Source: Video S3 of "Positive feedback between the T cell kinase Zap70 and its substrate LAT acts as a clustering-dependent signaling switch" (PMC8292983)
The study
The authors use blue light to control how the T cell kinase Zap70 and its substrate LAT assemble in cells that are not T cells, and monitor downstream signaling with live reporters.

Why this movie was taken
It shows live NIH 3T3 mouse fibroblasts, serum-starved for 2 h, probably expressing the "iLID-Drop" construct: TagRFP-SspB-Zap70 plus LAT fused to iLID (designed to bind SspB in blue light) and to a light-sensitive optoDroplet domain (FUS N-Cry2, designed to cluster in blue light). Three greyscale panels show the same field by spinning-disk confocal: left, Zap70 (TagRFP); middle, ErkKTR-irFP, a reporter that leaves the nucleus when Erk is active; right, GCaMP6f, brighter when calcium rises. Frames are 15 s apart for 15 min; the printed clock runs 00:00 to 00:15, read as hours:minutes. A blue bar under the clock appears to mark blue light. The scale bar in the left panel is unlabelled (the matching figure uses 20 µm).

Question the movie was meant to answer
Does blue light change the distribution of Zap70 and the Erk and calcium reporters in these cells, and if so how and when?

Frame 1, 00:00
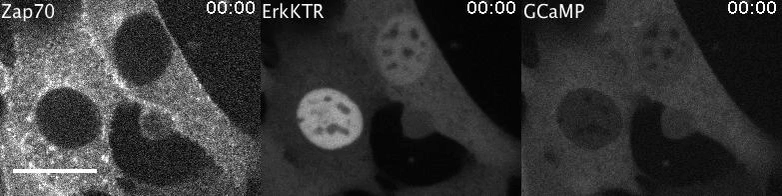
These fibroblasts lack the T cell receptor and normally have no Zap70 or LAT, so the experiment asks how much of T cell signalling can be rebuilt from two parts. In T cells, active Zap70 phosphorylates LAT tyrosines. Phospho-LAT then gathers Grb2–SOS, which drives Ras and Erk, and PLCγ1, which makes IP3 and releases calcium from the ER. Fibroblasts have their own versions of this downstream machinery. Blue light should bind Zap70 to LAT through iLID–SspB while Cry2 clusters LAT, testing whether proximity and clustering are enough to start signalling.

For now both outputs look low. Zap70 is mainly cytoplasmic and excluded from nuclei, with a few small puncta and a brighter line where two cells meet. That line could be overlapping membranes or some Zap70 already at the membrane, perhaps because GCaMP's excitation light can itself engage the optogenetic domains. ErkKTR is strongly nuclear in the lower-left cell, sparing what are probably nucleoli, so Erk activity there is low, as expected after serum starvation. The upper cell's reporter is only modestly nuclear, suggesting somewhat higher basal Erk activity. GCaMP is uniformly dim, consistent with resting calcium, and no blue bar is shown yet.

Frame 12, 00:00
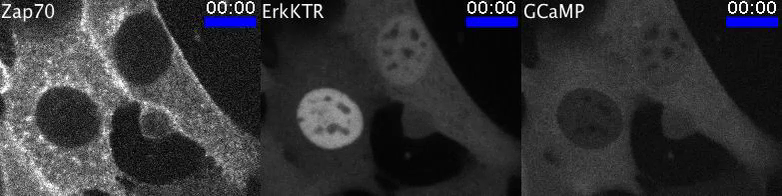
Blue light has come on, and within one 15 s frame Zap70 begins moving from the cytoplasm to membranes. Zap70 brightens along the contact between the two cells, along outer edges of the lower-left cell, and around the rim of the small rounded protrusion in the gap between cells. The cytoplasm looks less uniform, with bright dots standing out around the lower-left nucleus. LAT is normally anchored in the plasma membrane by a transmembrane segment and palmitoylation, so the simplest reading is that light-opened iLID on LAT is capturing SspB-Zap70, a binding step known to take seconds. The dots may be LAT on Golgi or endosomal membranes, or early Cry2 clusters; LAT itself is not imaged, so I cannot separate these.

Neither output has clearly responded: ErkKTR remains nuclear in the lower-left cell and GCaMP stays dim. Recruitment therefore precedes any visible signalling, as expected if phosphorylation and the Ras–Erk and PLCγ1 steps need more time.

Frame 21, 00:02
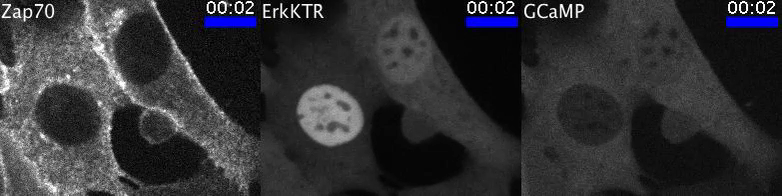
Zap70 keeps accumulating at the plasma membrane over these two minutes, building on a recruitment that began within seconds. The upper cell's free edge, faint before, is now a thin, nearly continuous line, and the cell contact and the rim of the rounded protrusion are sharper. Edge and contact now stand about 2.3 and 3.3 times above the upper cell's cytoplasm, up from 1.6 and 2.4 in the first lit frame, partly because the cytoplasm has dimmed. That pattern fits soluble SspB-Zap70 being captured by membrane LAT. Some Zap70 also gathers beside the upper nucleus, facing the contact, and in dots around the lower-left nucleus. These are probably LAT on Golgi or endosomal membranes, and some could be Cry2-driven clusters.

Signalling lags behind. ErkKTR has not moved in either cell: the upper nucleus stays about 1.5 times as bright as its cytoplasm, and the lower-left one about 4 times. GCaMP shows no calcium spike. Either LAT phosphorylation is still building up, or recruitment has not yet engaged enough Grb2–SOS and PLCγ1.

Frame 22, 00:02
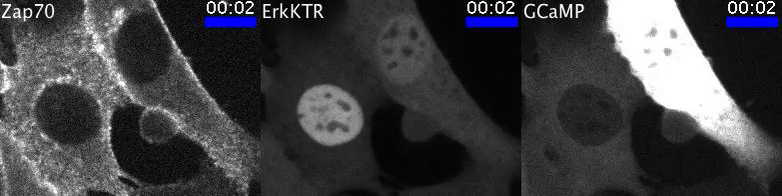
The upper cell has fired a calcium response: within one 15 s step, GCaMP goes from near resting to saturating the display through cytoplasm and nucleus, sparing only the probable nucleoli. Zap70 barely changes over the same step, so a gradual build-up upstream appears to have crossed a threshold. The likely route is phospho-LAT recruiting PLCγ1, whose IP3 opens ER channels that calcium itself helps open, giving an all-or-none release; calcium then enters the nucleus through its pores. Entry across the plasma membrane could add to it, and a spontaneous spike cannot be excluded from one cell.

The lower-left cell stays dim despite its own Zap70 recruitment, so the signal has not visibly crossed the contact. The rounded protrusion also stays dim, suggesting it does not belong to the upper cell. ErkKTR does not respond: nucleus and cytoplasm dim together slightly in both cells, so their ratio, and with it the readout of Erk activity, is unchanged.

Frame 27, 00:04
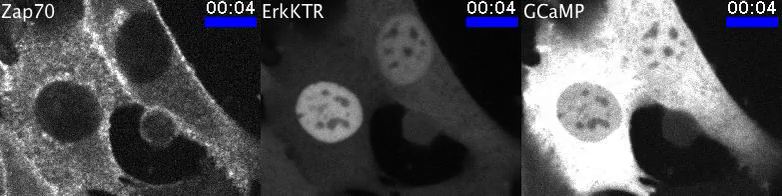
The lower-left cell has now fired its own calcium response, about 75 s after its neighbour: its GCaMP stays at rest until the last 15 s step, then saturates the cytoplasm and rises in the nucleus too. Its Zap70 changes little during that step, again fitting slow build-up of phospho-LAT–PLCγ1 signalling to a threshold for explosive IP3-driven release. A second responder makes a chance spontaneous spike less likely. The rounded protrusion stays dim through both responses, so it probably belongs to neither cell.

The upper cell's GCaMP stays saturated for about 30 s and falls over the next 30 s, probably as SERCA and plasma-membrane pumps clear calcium. It never reaches rest, and in the last step it rises again, together with the neighbour's first spike. Calcium waves through gap junctions usually cross in seconds, so the 75 s delay favours independent firing, but this coincidence leaves a weak link, such as slow IP3 leakage, possible. Zap70 still builds slowly along that cell's free edge.

ErkKTR moves the unexpected way: the upper nucleus becomes brighter against its cytoplasm, about 1.7-fold compared with 1.5-fold before, so Erk activity there may have dipped, or calcium may have altered reporter transport. The lower-left reporter remains nuclear.

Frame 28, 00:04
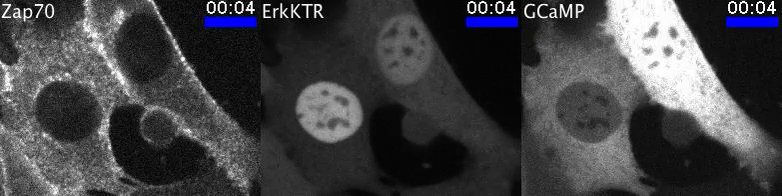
The upper cell completes a second calcium rise, so its response repeats rather than being a single release: GCaMP, already climbing from its partly recovered level as the neighbour spiked, now nears saturation in cytoplasm and nucleus. Meanwhile, the lower-left cell's spike collapses within the same clock minute to a moderate level, still above its earlier rest, in both compartments.

The membrane Zap70 pattern hardly changes, so the calcium swings probably arise downstream. Continued PLCγ1 activity could keep IP3 raised while calcium first opens and then inhibits IP3 receptors; SERCA and plasma-membrane pumps would lower calcium and allow another release. This is still only one repeat, so a regular oscillation is not established.

The cells part in this step, one rising as the other falls, although their rises overlapped one frame earlier. That argues against tight coupling, but exchange through gap junctions could still have helped one trigger the other. ErkKTR remains nuclear in both cells, and in the upper cell still slightly more so than at the start, so calcium has responded well ahead of any Erk activation.

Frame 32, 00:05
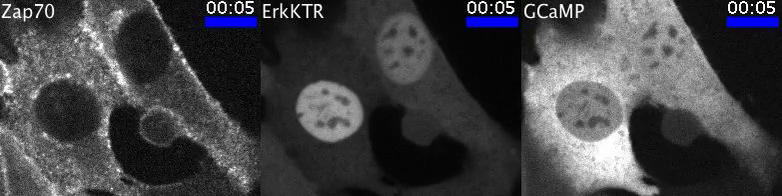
Both fibroblasts now show repeated calcium release, which supports oscillation rather than isolated spikes. The upper cell's GCaMP drops from near saturation to a moderate level within 15 s, saturates by the next frame, then declines over the following 30 s. Peaks only about 30 s apart are barely resolved by 15 s sampling, so the true rhythm could be faster. The lower-left cell stays moderate through that spike, then begins its second rise over the last two frames, more gradually than its first, with the nucleus rising but staying below the cytoplasm. A separate cell at the left edge also flares for about 30 s just before that rise, a possible third responder.

Membrane Zap70 holds its level with no swing to match, so the likely pacemaker is downstream: sustained IP3, with calcium first opening and then inhibiting IP3 receptors while pumps reset the cytosol. Its texture begins to change, though: along the upper cell's free edge the smooth line breaks into beads, consistent with Cry2-driven LAT clusters holding Zap70, though membrane folds could look similar. The lower-left rise follows flares in both neighbours, so weak coupling remains possible.

ErkKTR shows no activation. The upper nucleus is instead brighter, about 1.9 times its cytoplasm compared with 1.5 at the start, so Erk activity may have dipped, or calcium may affect the reporter's transport.

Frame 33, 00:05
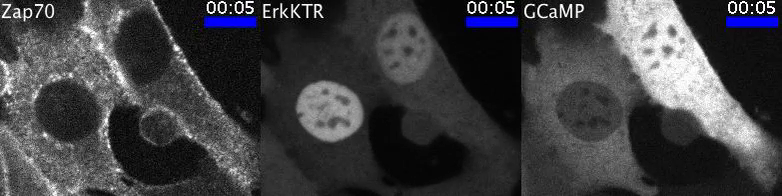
The two fibroblasts have swapped calcium states within the same clock minute, extending the repeated release in both. The upper cell fires again, GCaMP returning to near saturation in cytoplasm and nucleus, while the lower-left cell's second rise collapses in both compartments. The upper cell's signal stops sharply at the contact, and its neighbour falls as it peaks, so calcium is not visibly spreading between them. Each cell probably runs its own cycle of IP3-receptor opening, calcium-dependent closure and pump-driven clearance, although slow IP3 exchange remains possible.

The lower-left nucleus dims with its cytoplasm but remains darker throughout; it may hold less GCaMP, so this does not prove lower nuclear calcium.

Zap70 remains at the contact and free edges without a matching change, so membrane recruitment is sustained while calcium cycles downstream. ErkKTR stays nuclear in both cells, most strongly in the lower-left one: after several calcium releases, Erk-driven export is still undetected.

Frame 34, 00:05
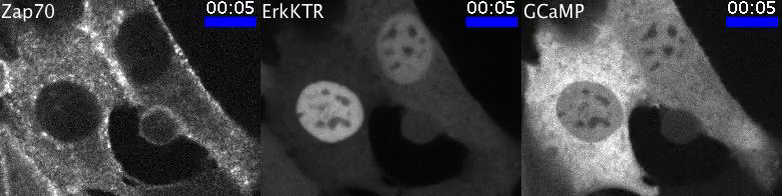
The two fibroblasts have traded calcium states again: the upper cell's GCaMP collapses from near saturation to a moderate level in cytoplasm and nucleus, while the lower-left cell fires a third rise, strongest in its cytoplasm. With three rises in the lower-left cell and several in its neighbour, oscillation is now well supported, probably with IP3 sustained by LAT-bound PLCγ1 while IP3 receptors open, close and recover.

The lower-left cell has again risen as or after its neighbour peaked, so I would soften my case for independent cycles. Slow IP3 or calcium exchange through gap junctions could stagger them, but two independent oscillators sampled every 15 s could also look this way.

Zap70 stays at the contact and free edges. The beading along the upper cell's free edge persists, while the lower-left cell's cytoplasm is no grainier than before, so any clustering is clearest at that membrane. ErkKTR remains nuclear in both cells, so calcium cycling still has no visible Erk activation to match.

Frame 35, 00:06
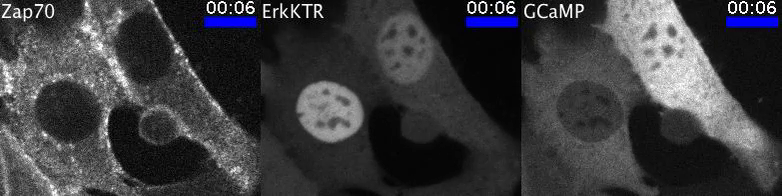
The two fibroblasts have swapped calcium states once more. The upper cell's GCaMP climbs again in cytoplasm and nucleus, though short of saturation, while the lower-left cell's third rise collapses in both. The upper cell's last three sampled peaks are each smaller than the one before, so its ER stores may be refilling only partly between closely spaced releases, or IP3 receptors may not fully recover. With a frame only every 15 s, the true peaks may also have been missed.

The alternation is now recurrent, but it does not settle the coupling question. Each cell's rise follows the other's peak, as slow exchange of IP3 or calcium through gap junctions could produce. Yet the GCaMP step at their contact stays sharp, and two independent oscillators with similar periods could also drift into opposite phase.

Zap70 stays along the contact and free edges with no swing to match, and remains beaded along the upper cell's free edge. ErkKTR is still nuclear in both cells: about six minutes in, calcium cycles without detectable Erk-driven export below the starting level.

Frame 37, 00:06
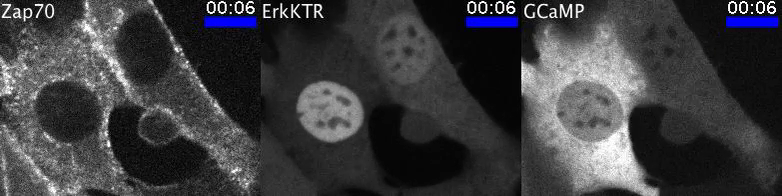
Calcium changes hands again between the two fibroblasts while Erk output begins to turn. The upper cell's GCaMP falls over two successive 15 s steps, in cytoplasm and nucleus alike, to rest through most of the cell and below its earlier moderate troughs; only its tapering process stays slightly raised. Release has largely stopped there, and pumps are clearing the cytosol more fully. The lower-left cell stays moderate through the first step, then fires its fourth rise in the second, with its nucleus rising less than its cytoplasm.

One frame before that rise, a third cell at the lower-left cell's far margin flares, with a sharp boundary against the still-dim lower-left cell. The same cell also flared just before the lower-left cell's second rise, so it could have helped trigger this one, although other rises had no such flare and coupling remains open.

Membrane Zap70 holds steady. The upper nucleus's ErkKTR falls from about 1.8 to 1.5 times its cytoplasm. This only returns it to its starting level, so it could be recovery from the earlier nuclear rise as well as the start of export. The lower-left reporter stays strongly nuclear, but its ratio slips by about a tenth, so both cells are moving in the same direction.

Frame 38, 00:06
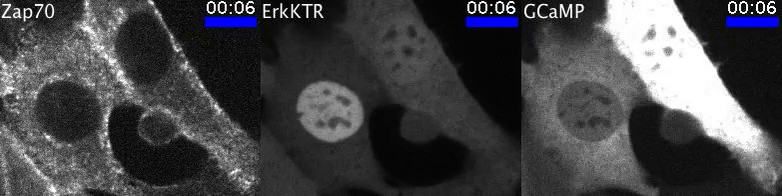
The upper fibroblast fires again from its deepest trough. GCaMP jumps from near rest to saturation through cytoplasm and nucleus, so the low point was a pause between releases with IP3 signalling still on, and pumps had probably refilled the ER. The process had stayed slightly above rest during that pause, so the release may have begun there. The lower-left cell's fourth rise collapses over the same interval. The rounded protrusion stays dim against its saturated neighbour. The alternation persists, with a sharp GCaMP step at the contact, and coupling remains unresolved.

The newer development is in Erk output, and it appears in both cells. The upper cell's ErkKTR keeps leaving the nucleus, which is now about 1.3 times its cytoplasm and below its starting level of 1.5. The lower-left nucleus still looks bright, but its ratio has dropped from about 4.0 to 3.6 as its cytoplasm brightens slightly. Gain in the cytoplasm as the nucleus loses signal points to export rather than bleaching. Erk activation therefore seems to be starting in the two cells almost together, although one step during a calcium peak must persist to be convincing. Membrane Zap70 is essentially unchanged.

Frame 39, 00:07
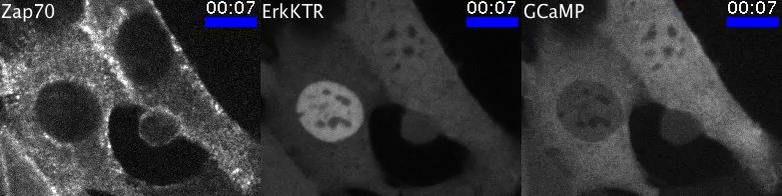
The upper fibroblast ends another calcium release: GCaMP falls from saturation to a moderate level in cytoplasm and nucleus together, as expected when IP3 receptors close and SERCA and plasma-membrane pumps clear calcium. The lower-left cell does not rise this time. It stays low and dims further, so both cells are falling together. That weakens strict alternation and favours separate oscillators drifting in phase, though a delayed rise would still fit weak coupling.

ErkKTR loss has outlasted the calcium peak in both cells. The upper nucleus now nearly matches its cytoplasm, with nucleoli as the main dark marks. The lower-left nucleus is still strongly bright, but its ratio to cytoplasm has fallen again, to about 3.2 from 4.4 a minute earlier, while its cytoplasm has brightened by about a tenth. This makes a calcium-linked artefact less likely and strengthens the case for Erk activation, probably through phospho-LAT, Grb2–SOS and Ras. The upper cell looks further along partly because far less of its reporter was nuclear at the start. Zap70 stays at the contact and free edges, so the upstream input appears sustained.

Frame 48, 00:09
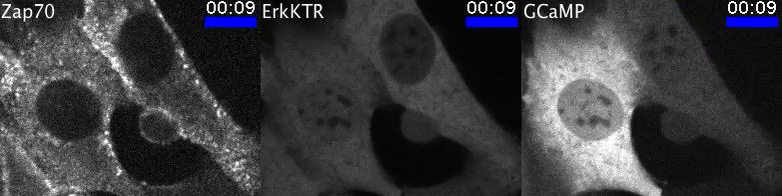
Erk is now clearly active in both fibroblasts. The lower-left nucleus loses ErkKTR steadily over about two minutes, until it matches and then falls just below its cytoplasm. The upper nucleus drops to about half its cytoplasm. Cytoplasm brightens in both as the nuclei darken, so the reporter is moving out rather than bleaching, and export continues through calcium peaks and troughs alike, which argues against a calcium-linked artefact. The lower-left cell trails by less than a minute at half-loss, but matches its cytoplasm nearly two minutes later, because far more of its reporter was nuclear at the start.

The likely route is phospho-LAT recruiting Grb2–SOS, then Ras, Raf and MEK, with Erk phosphorylating the reporter to favour export. This slower, sustained output contrasts with calcium, which still cycles. The upper cell fires twice, and before the first release its tapering process brightens while most of the cell body is near rest, so that release probably spread from there. The lower-left cell rises modestly, falls, then fires strongly just after its neighbour's second peak. Zap70 remains at the membranes, consistent with continuous input feeding both branches. Without a dark control, light dependence rests on timing.

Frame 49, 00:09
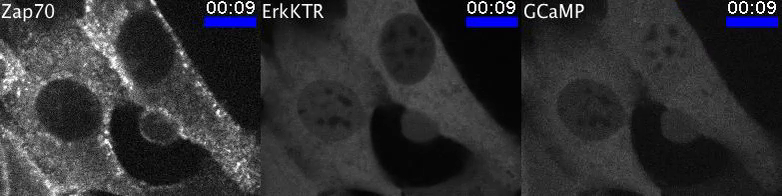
The lower-left fibroblast ends its strong calcium release within one 15 s step. GCaMP drops from near saturation to a low level in cytoplasm and nucleus together, so nuclear calcium is probably falling as the cytosol is cleared. IP3 receptors have probably closed, with SERCA and plasma-membrane pumps removing the calcium. The upper cell does not fire in exchange and stays at rest, putting both cells in another shared trough, as they were about a minute earlier. That again argues against strict alternation, although a delayed rise could still come.

Erk output does not follow the calcium drop. ErkKTR stays clearly depleted from the upper nucleus, at just under half its cytoplasm, and is now about a fifth below the cytoplasm in the lower-left one and still falling, so Erk activity appears sustained in both.

Zap70 remains at the membranes. The beading that began along the upper cell's free edge at about five minutes is now pronounced, with bright dots also in its tapering process and along the contact. This is consistent with Cry2-driven LAT clusters holding Zap70, though membrane folds could look similar.

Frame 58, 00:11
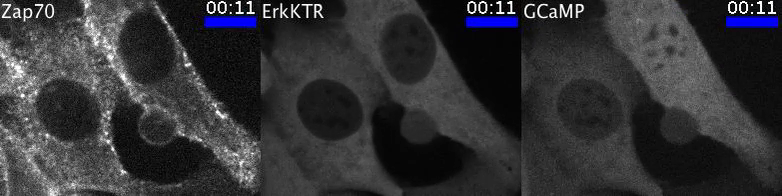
Erk signalling deepens in the lower-left fibroblast until it catches up with, and slightly passes, its neighbour. Its nucleus goes from about a fifth below its cytoplasm to less than half of it, and its nucleoli become faint as the surrounding nucleoplasm empties of ErkKTR. The upper nucleus stays depleted at a plateau of about 0.4. This gradual loss, through several calcium swings, fits sustained Erk activity, probably through Ras.

Calcium is still released in pulses, but more sparsely than the upper cell's earlier 30 s repeats. That cell fires, returns to near rest within about 30–45 s, then fires again less brightly about 90 s after the first peak. In the first pulse its cytoplasm outshines the nucleus, perhaps because release was caught before calcium equilibrated through nuclear pores. Slower ER refilling, falling IP3 or negative feedback could explain the wider spacing. The lower-left cell makes only a modest rise while its neighbour is at rest, further weakening tight coupling.

Zap70 keeps its beaded membrane pattern, so upstream recruitment persists.

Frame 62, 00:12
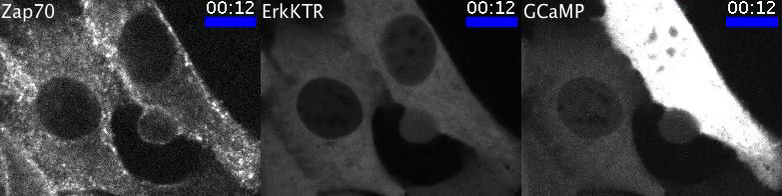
The upper fibroblast can still mount a full calcium release after 12 minutes. Its weaker pulse decays to near rest within 15 s, GCaMP stays low for about 45 s, then saturates through cytoplasm and nucleus in one step, about 75 s after the last pulse. ER stores and IP3 signalling are therefore not exhausted. The longer quiet period probably lets IP3 receptors recover and SERCA refill the ER; the previous pulse may simply have been sampled off its peak.

The lower-left cell makes a smaller rise as its neighbour falls, holds it for two frames and returns to low before the neighbour fires. This out-of-phase order resembles the earlier alternation, but weak coupling and independent timing both still fit.

ErkKTR stays depleted from both nuclei, with no reversal at these peaks and troughs. Zap70 remains beaded at membranes, consistent with continued upstream input.

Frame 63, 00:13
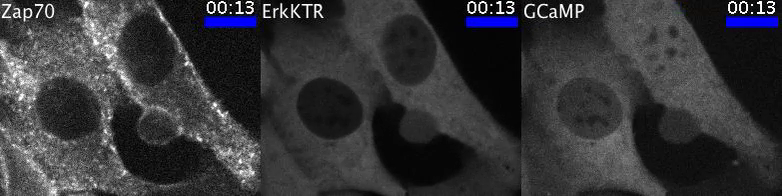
The upper fibroblast ends its full release by the next clock minute. GCaMP falls from saturation to a moderate level in nucleus and cytoplasm alike, so nuclear calcium probably clears along with the cytosol as IP3 receptors close and SERCA and plasma-membrane pumps catch up. The level stays above its recent near-rest troughs, so clearance may be unfinished, or some release or entry may continue.

The lower-left cell rises modestly as its neighbour falls, more in its cytoplasm than its nucleus. This repeats the out-of-phase order of the last cycle. A weak rise after such a large neighbouring release could reflect a little IP3 crossing the contact, or just a small independent pulse; the earlier shared troughs still count against tight coupling.

ErkKTR remains depleted from both nuclei, unaffected by the calcium fall, as expected if Erk activity is sustained. Zap70 is still beaded at membranes and in puncta around the lower-left nucleus, so upstream recruitment persists.

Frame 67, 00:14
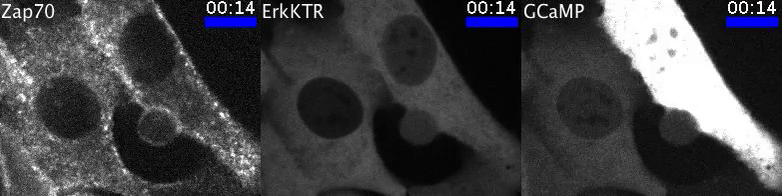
The upper fibroblast's calcium release is caught starting as a wave. After GCaMP falls to near rest, it brightens first in the tapering process, grading down toward a still-dim nucleus; 15 s later the whole cell is saturated except probable nucleoli. An earlier release, between 00:07 and 00:08, also followed brightening of this process, so the site recurs, and the one-step rises may be waves missed by the sampling. Calcium diffusing between IP3 receptors and opening them in turn is the likely mechanism. The process is densely dotted with Zap70 and thin, so its high membrane-to-cytosol ratio may let IP3 build up fastest there, though the wave could have entered from beyond the field.

The lower-left cell's modest rise strengthens briefly, then collapses and stays low for about 30 s before this release. Since the wave starts away from their shared contact, direct triggering by this neighbour is unlikely for this release.

ErkKTR remains depleted from both nuclei and Zap70 remains beaded at membranes, so sustained Erk output and upstream recruitment continue alongside pulsed calcium. The upper nucleus's ratio creeps up slightly, from about 0.42 to 0.47, while the lower-left one does not.

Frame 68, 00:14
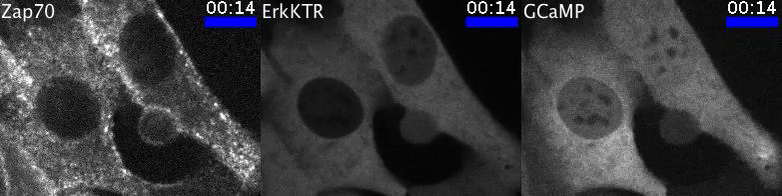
The two fibroblasts trade calcium states again within one clock minute. The upper cell's release ends, with GCaMP falling from saturation to a moderate level in cytoplasm and nucleus together, probably as IP3 receptors close and pumps clear the calcium. A small spot near the tip of its process, the end where the last wave began, stays slightly brighter, perhaps from lingering release or just thicker cytoplasm.

The lower-left cell rises moderately as its neighbour falls, with its cytoplasm brighter than its nucleus. A rise has now come within 15–30 s of each of the upper cell's last three releases, one of them partial, which modestly strengthens the case for weak coupling, perhaps by IP3 crossing gap junctions. Yet no rise followed the release at 00:10 for about 45 s, this one is not confined to the contact, and earlier shared troughs keep independent timing possible.

ErkKTR stays depleted from both nuclei and Zap70 stays beaded at membranes, so Erk output and upstream recruitment both outlast each calcium pulse.

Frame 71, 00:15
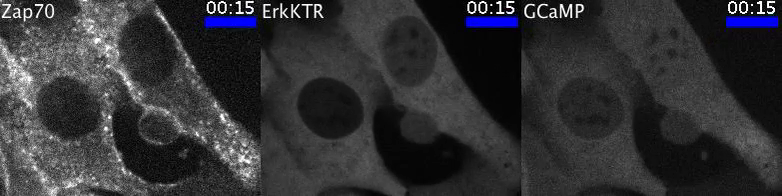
Both fibroblasts clear their calcium, then the upper cell appears to begin another release from its tapering process. GCaMP falls mostly within 15 s in both cells and reaches a shared trough by 30 s, as expected with IP3 receptors closed and pumps at work. In the last frame the upper cell's process brightens, grading down toward a dimmer cell body, while its neighbour stays low. This resembles the earlier waves and suggests the process is a recurrent initiation site, perhaps because IP3 builds up there, though the movie catches only the start. A rise beginning away from the contact, with the neighbour quiet, again argues against direct triggering by that cell.

ErkKTR remains depleted from both nuclei, but the cells are diverging. The upper nucleus has crept back to about 0.55 of its cytoplasm from a low of about 0.4, while the lower-left one holds near 0.34. Erk activity may be starting to adapt in the upper cell, for example through feedback onto SOS or Raf. Zap70 stays beaded at membranes: sustained recruitment accompanies pulsed calcium and slower, persistent Erk output. Without a dark phase, reversibility remains untested.

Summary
These fibroblasts lack T cell receptors, so the construct supplies Zap70 and LAT and leaves the rest to the cells' own machinery. Zap70 begins as mainly cytoplasmic. Within about 15 s of blue light (clock 00:00) it starts collecting at membranes, presumably bound to unseen LAT. It builds up steeply over two minutes and more slowly until about 00:04, and remains there to 00:15. From about 00:05 the upper cell's free edge breaks into beads, consistent with clustering.

Calcium responds next, abruptly: the upper cell at 00:02, the lower-left at 00:04. Both then release calcium repeatedly without matching changes in Zap70, so the pulses probably arise downstream, from PLCγ1, IP3 receptors and pumps. They become sparser after about 00:10, yet the upper cell still fires fully at 00:14.

Erk activation is slowest. The upper nucleus first gains ErkKTR, from about 1.5 to 1.9 times its cytoplasm between 00:03 and 00:05. Export then becomes apparent in both cells at about 00:06, within roughly 30 s of each other. The upper nucleus matches its cytoplasm just after 00:07, and the lower-left, which started far more nuclear, at 00:09. Both stay depleted through calcium peaks and troughs. The likely route is Grb2–SOS to Ras. One sustained input thus accompanies pulsed calcium and persistent Erk output.

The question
Partly answered. All three signals change after blue light, in a clear order. Zap70 moves to membranes in the first lit frames (00:00), and its edges are sharp by 00:02. GCaMP saturates the upper cell at 00:02 and the lower-left at 00:04, then pulses; the 00:05 and 00:06 frames show the cells in opposite states. ErkKTR is still nuclear in both cells at 00:06, but depleted from both nuclei at 00:11 and 00:15.

The rapid Zap70 shift makes light the likely cause. In a companion movie, probably of cells with recruitment but no optoDroplet domain, Zap70 also reaches the membrane, yet GCaMP stays flat and ErkKTR stays nuclear for 15 min. Light and recruitment alone therefore did not suffice there, which supports a role for clustering. Within this movie, causation still rests on timing in two main cells, with a single dark exposure as baseline, no dark phase, and LAT unseen. Reversibility is untested.

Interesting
1. The upper cell's calcium release starts in its thin, Zap70-rich process at 00:13, and apparently also at 00:07 and 00:15. High membrane-to-cytosol ratio may concentrate IP3 there. Confidence is moderate for the site, low for the cause, since a wave could enter from outside the field. Faster, wider imaging, or illuminating only the process, would test it.

2. The lower-left cell often rises as its upper neighbour falls, and two of its rises came within about 15–30 s of a flare in a third cell at the field's edge, perhaps through IP3 crossing gap junctions. Confidence is low: shared troughs, sharp GCaMP steps at the contacts and 15 s sampling also fit independent oscillators. Gap-junction block, or lighting one cell, would separate these.

3. Erk output is not a simple rise in the upper cell. Its reporter first becomes more nuclear after the first calcium release, and later creeps back from about 0.4 to 0.55 of cytoplasm between 00:11 and 00:15, while the lower-left nucleus stays at its lowest. The first change could be a dip in Erk activity or a calcium effect on reporter transport; the second could be negative feedback onto SOS or Raf. Confidence is good for the changes, low for the causes and from one cell. Longer recordings of many cells, calcium buffering and a MEK inhibitor would test them.

